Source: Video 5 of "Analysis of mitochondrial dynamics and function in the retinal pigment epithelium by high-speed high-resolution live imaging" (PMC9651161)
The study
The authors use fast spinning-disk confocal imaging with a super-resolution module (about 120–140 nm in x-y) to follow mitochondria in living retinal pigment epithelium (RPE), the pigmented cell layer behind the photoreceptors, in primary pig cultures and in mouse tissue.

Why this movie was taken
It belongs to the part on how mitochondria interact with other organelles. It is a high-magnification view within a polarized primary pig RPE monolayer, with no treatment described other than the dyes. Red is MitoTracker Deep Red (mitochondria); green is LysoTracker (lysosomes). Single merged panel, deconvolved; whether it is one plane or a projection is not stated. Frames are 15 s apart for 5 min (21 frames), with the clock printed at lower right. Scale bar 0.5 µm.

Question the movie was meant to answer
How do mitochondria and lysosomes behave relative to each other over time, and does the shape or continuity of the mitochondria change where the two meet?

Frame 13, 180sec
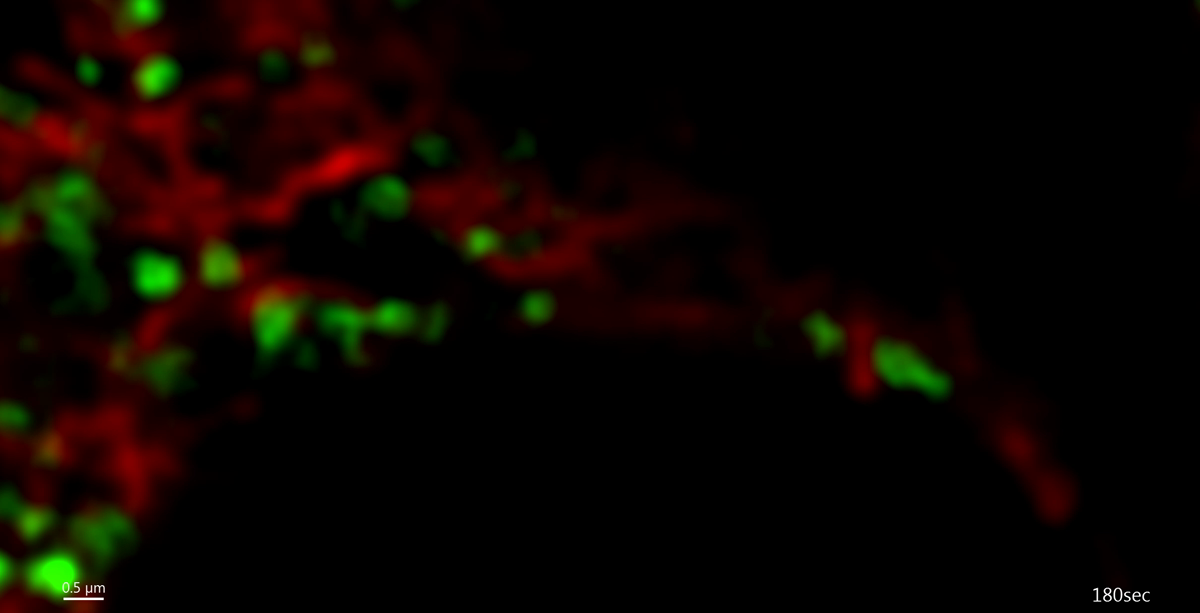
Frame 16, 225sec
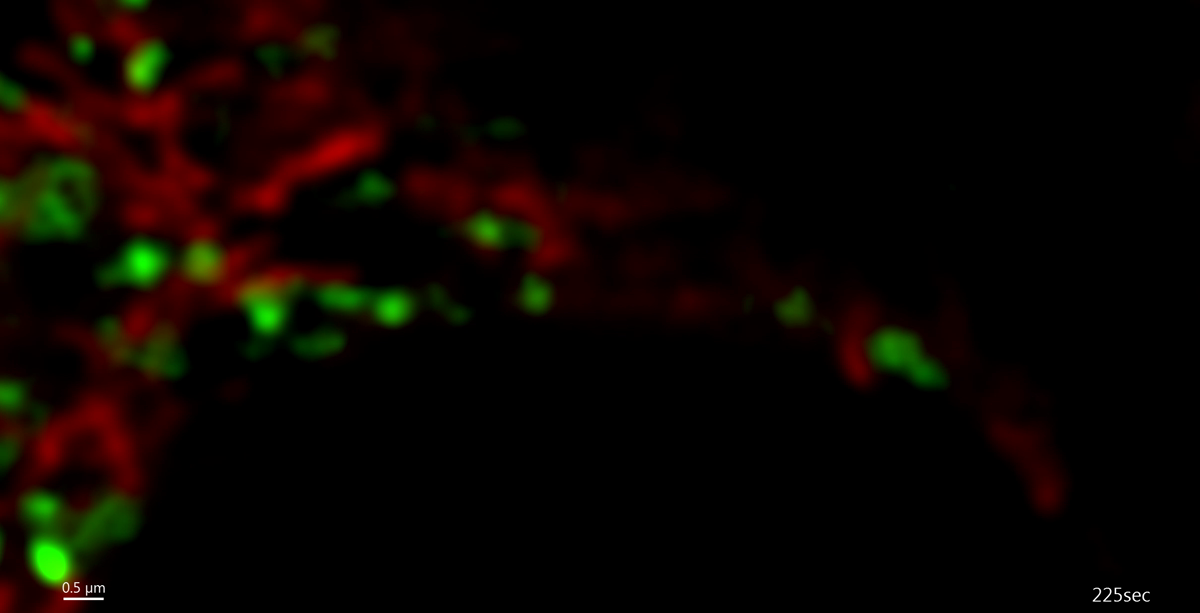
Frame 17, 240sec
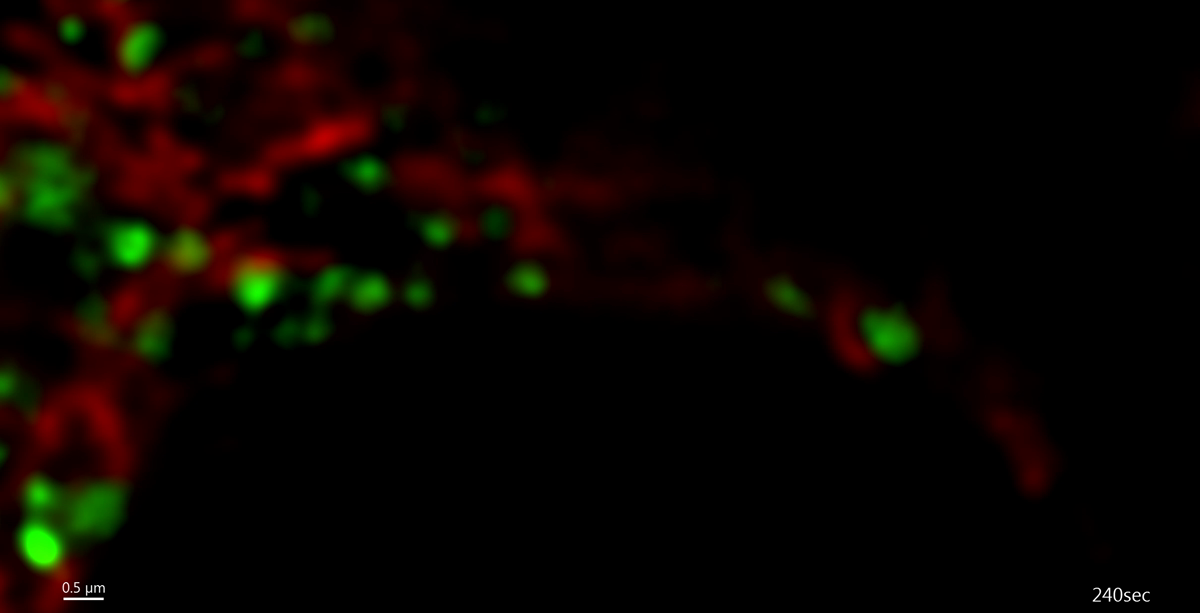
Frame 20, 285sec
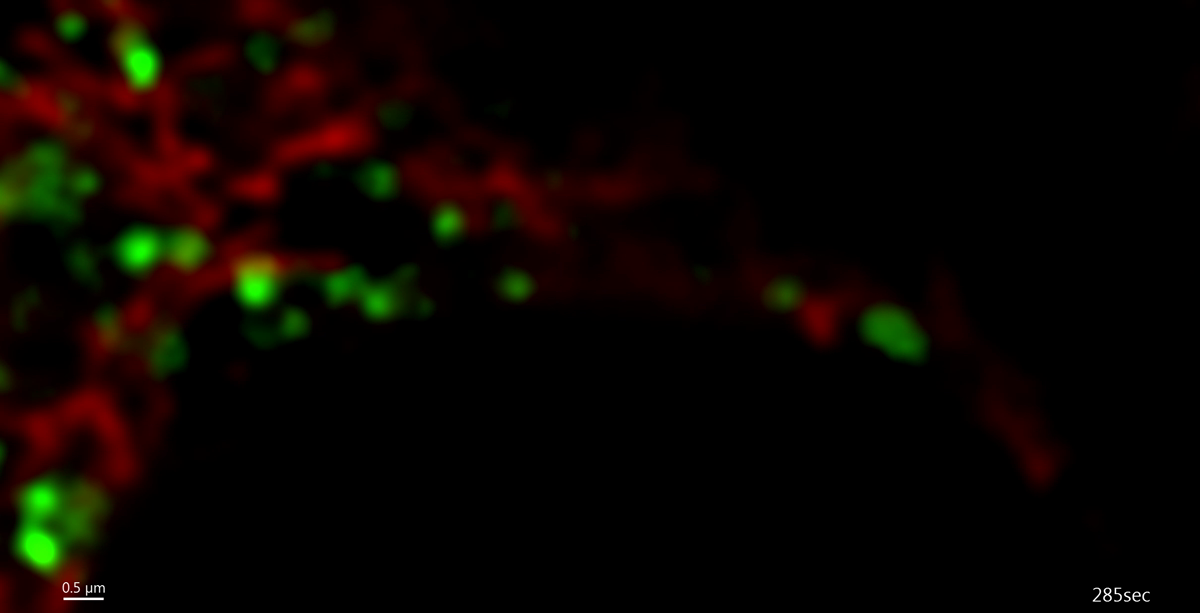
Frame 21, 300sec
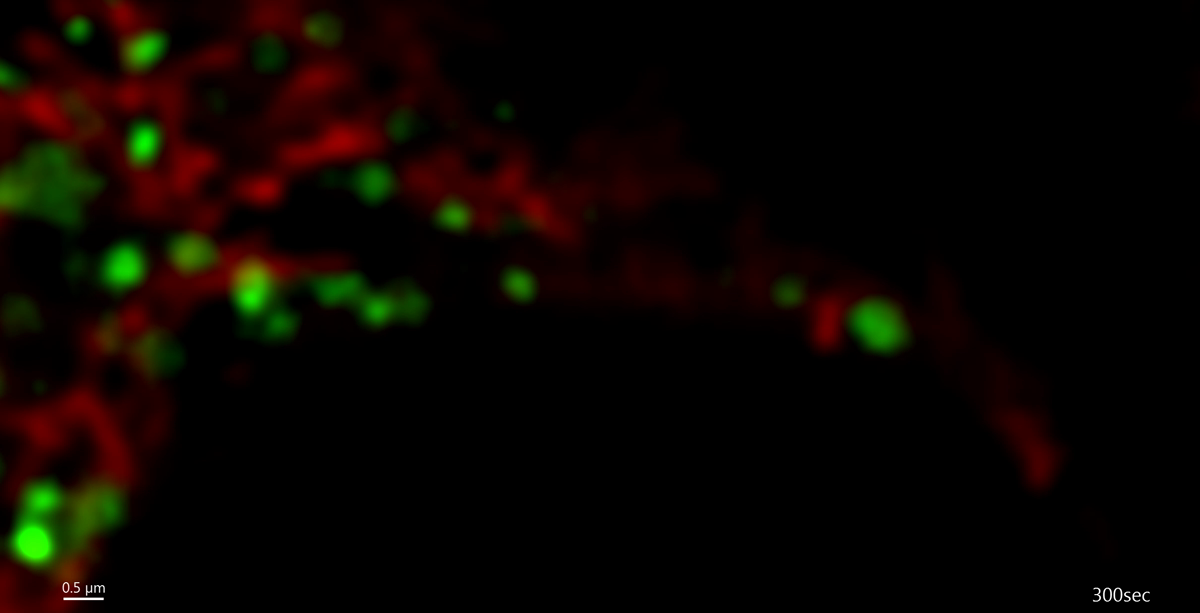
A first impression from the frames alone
One round lysosome appears to carry both LysoTracker and MitoTracker signal as it moves, while its bright neighbour does not. Frames: after leaving its bright neighbour, this roughly 0.5 µm body shifts onto a mitochondrial tubule at about 180 s. From then it shows mixed signal across most of its disc through 300 s, even after moving back beside the neighbour, which stays nearly pure LysoTracker. A simple edge contact would colour only one side. Inference: it could hold mitochondrial material (a mitolysosome or mitochondria-derived vesicle), or trapped dye or autofluorescent lipofuscin, which RPE lysosomes are known to contain. A mitochondrion above or below it is the main plain alternative. The notes do not mention this body's mixed signal.

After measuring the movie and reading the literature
A lysosome overlying a mitochondrial tubule looks double-labelled
One lysosome does look yellow, but its red is no more spot-like than ordinary stretches of mitochondrial tubule of the same brightness elsewhere in the movie, so the mixed colour is most simply a lysosome overlapping a mitochondrion in the image.

RPE cells digest photoreceptor debris and worn mitochondria, so a lysosome carrying mitochondrial dye would matter. The first reader saw one lysosome turn yellow as it moved while its bright neighbour stayed green. The decisive experiments (z-stack, undyed cells, mt-Keima) are absent, so this rests on one body in one movie.

The colour is real. In 9 of 9 frames from 180 to 300 s the body has red of 56-76 and a red/green ratio of 0.30-0.64, against 0.07-0.09 for its neighbour; 3% of other puncta match its median. Bleed-through is too small. But the mixing did not begin at 180 s: it is present in all 7 earlier tracked frames.

The separate red channel, named by the first reader as the test, shows tubules and a junction at the body's position and no distinct round spot travelling with it. I then compared the body with 40 stretches of equally bright mitochondrion per frame. Its red centre stands out by 10.0 levels in frames 13-21, and ordinary tubule by 10.8 (p = 0.62). It beats the matched mean in 8 of 16 frames. An added 20-level spot raised the value to 22.8, which 9% of single matched positions reach, so moderate extra content should have shown; weak content would not. At 165 s the body sits in a red trough, and at 195 s its green peaks while its red/green ratio is lowest. The neighbour stays pure because it lies in a mitochondrion-poor gap.

Some measurements go the other way. Central red is positive in 7 of 7 frames 15-21, with weak local maxima in 4 of 16. Red was higher with the body than without it at the same registered place in 13 of 16 frames. The line-continuity test holds in 12 of 16 frames overall but 5 of 9 late ones. A lysosome resting on a tubule would also produce these, so they leave cargo possible rather than favoured. Green and red do not correlate significantly across frames.

The paper reports lysosome-mitochondrion interactions preceding fission and shows another spot of this movie in Fig. 4C; the supplement adds only a caption and dye list. No other movie has a lysosome dye. Contacts lasting over a minute are known in neurons, and mitochondrial cargo in RPE lysosomes is known too.

Seen: mixed colour, and red indistinguishable from tubule. Inferred: overlap in the image, about 82%. Untested: axial position, true contact, and weak cargo. The mitolysosome reading is not supported.

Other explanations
1. Mitochondrial material inside (mitolysosome or mitochondria-derived vesicle), about 8%. For: high R/G, weak central red in 7 of 7 frames 15-21, high rank in frames 20-21. Against: no excess over matched tubule, trough in frame 12, lowest R/G at brightest green. Deciding test (mt-Keima or mito-QC) not available.
2. Trapped MitoTracker or far-red lipofuscin, about 4%. For: RPE lysosomes do hold autofluorescent material (established). Against: same as above; bright lysosomes go down to R/G 0.05-0.06. No undyed control, so untested directly.
3. Bleed-through as the main cause, under 2%: the neighbour has more green and only 14-20 red.
4. Deconvolution, sequential-channel offset or 15 s sampling, about 4%: could broaden apparent overlap; not measured separately.
5. True membrane contact rather than crossing: a version of the favoured reading, not separable in one view. In one jump (12->13) the body moved 22 px and the surrounding red patch +4 px the other way, but the patch is large, so this says little about tethering.

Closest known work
Nearest opened: PMC7985376 (passages): mitochondria-lysosome contacts in human neurons, also seen with MitoTracker and LysoTracker, mean 88 s, described as distinct from mitophagy or vesicle delivery. Same: a lysosome staying at a mitochondrion for over a minute. Differs: neurons, 2 s sampling, quantified. Nothing of substance is left as new here, except that this is one example in RPE.
PMC9651161 (opened): same movie; interactions before fission, not this body.
PMC6503994 (passages): mt-Keima in lysosomes of ARPE-19 and primary human RPE; lysosomal mitochondrial cargo in RPE is therefore known already.
PMC8429648 (passages): lysosomes recruited to mitochondrial division sites; other cells, different question.
PMC9437119 (abstract in search only; not opened): lysosome-lysosome untethering at mitochondria.
PMC6209448: could not be opened.

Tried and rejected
Same place without the body, after drift registration: red is higher with the body in 13 of 16 frames, which goes against me; not decisive, because the network deforms and shifts at frames 15-17. Rigid co-moving offsets: 15% of 60 equal or beat the body; superseded by the brightness-matched test. Non-negativity bound: too loose (22-67 levels). Within-disc pixel correlation: -0.84 to 0.79, uninformative. Ridge axis was chosen post hoc, so it was rerun with matched positions and a spike-in: supportive overall, weaker in late frames (5 of 9). A first version of the matched test gave no output and was replaced by a faster one. Movies 1 and 4: no lysosome dye. Identity of the body across 9->10 and 12->13 (moves about 0.3 um in 15 s) is likely, not certain. The matched-test p values treat frames as independent, which they are not.

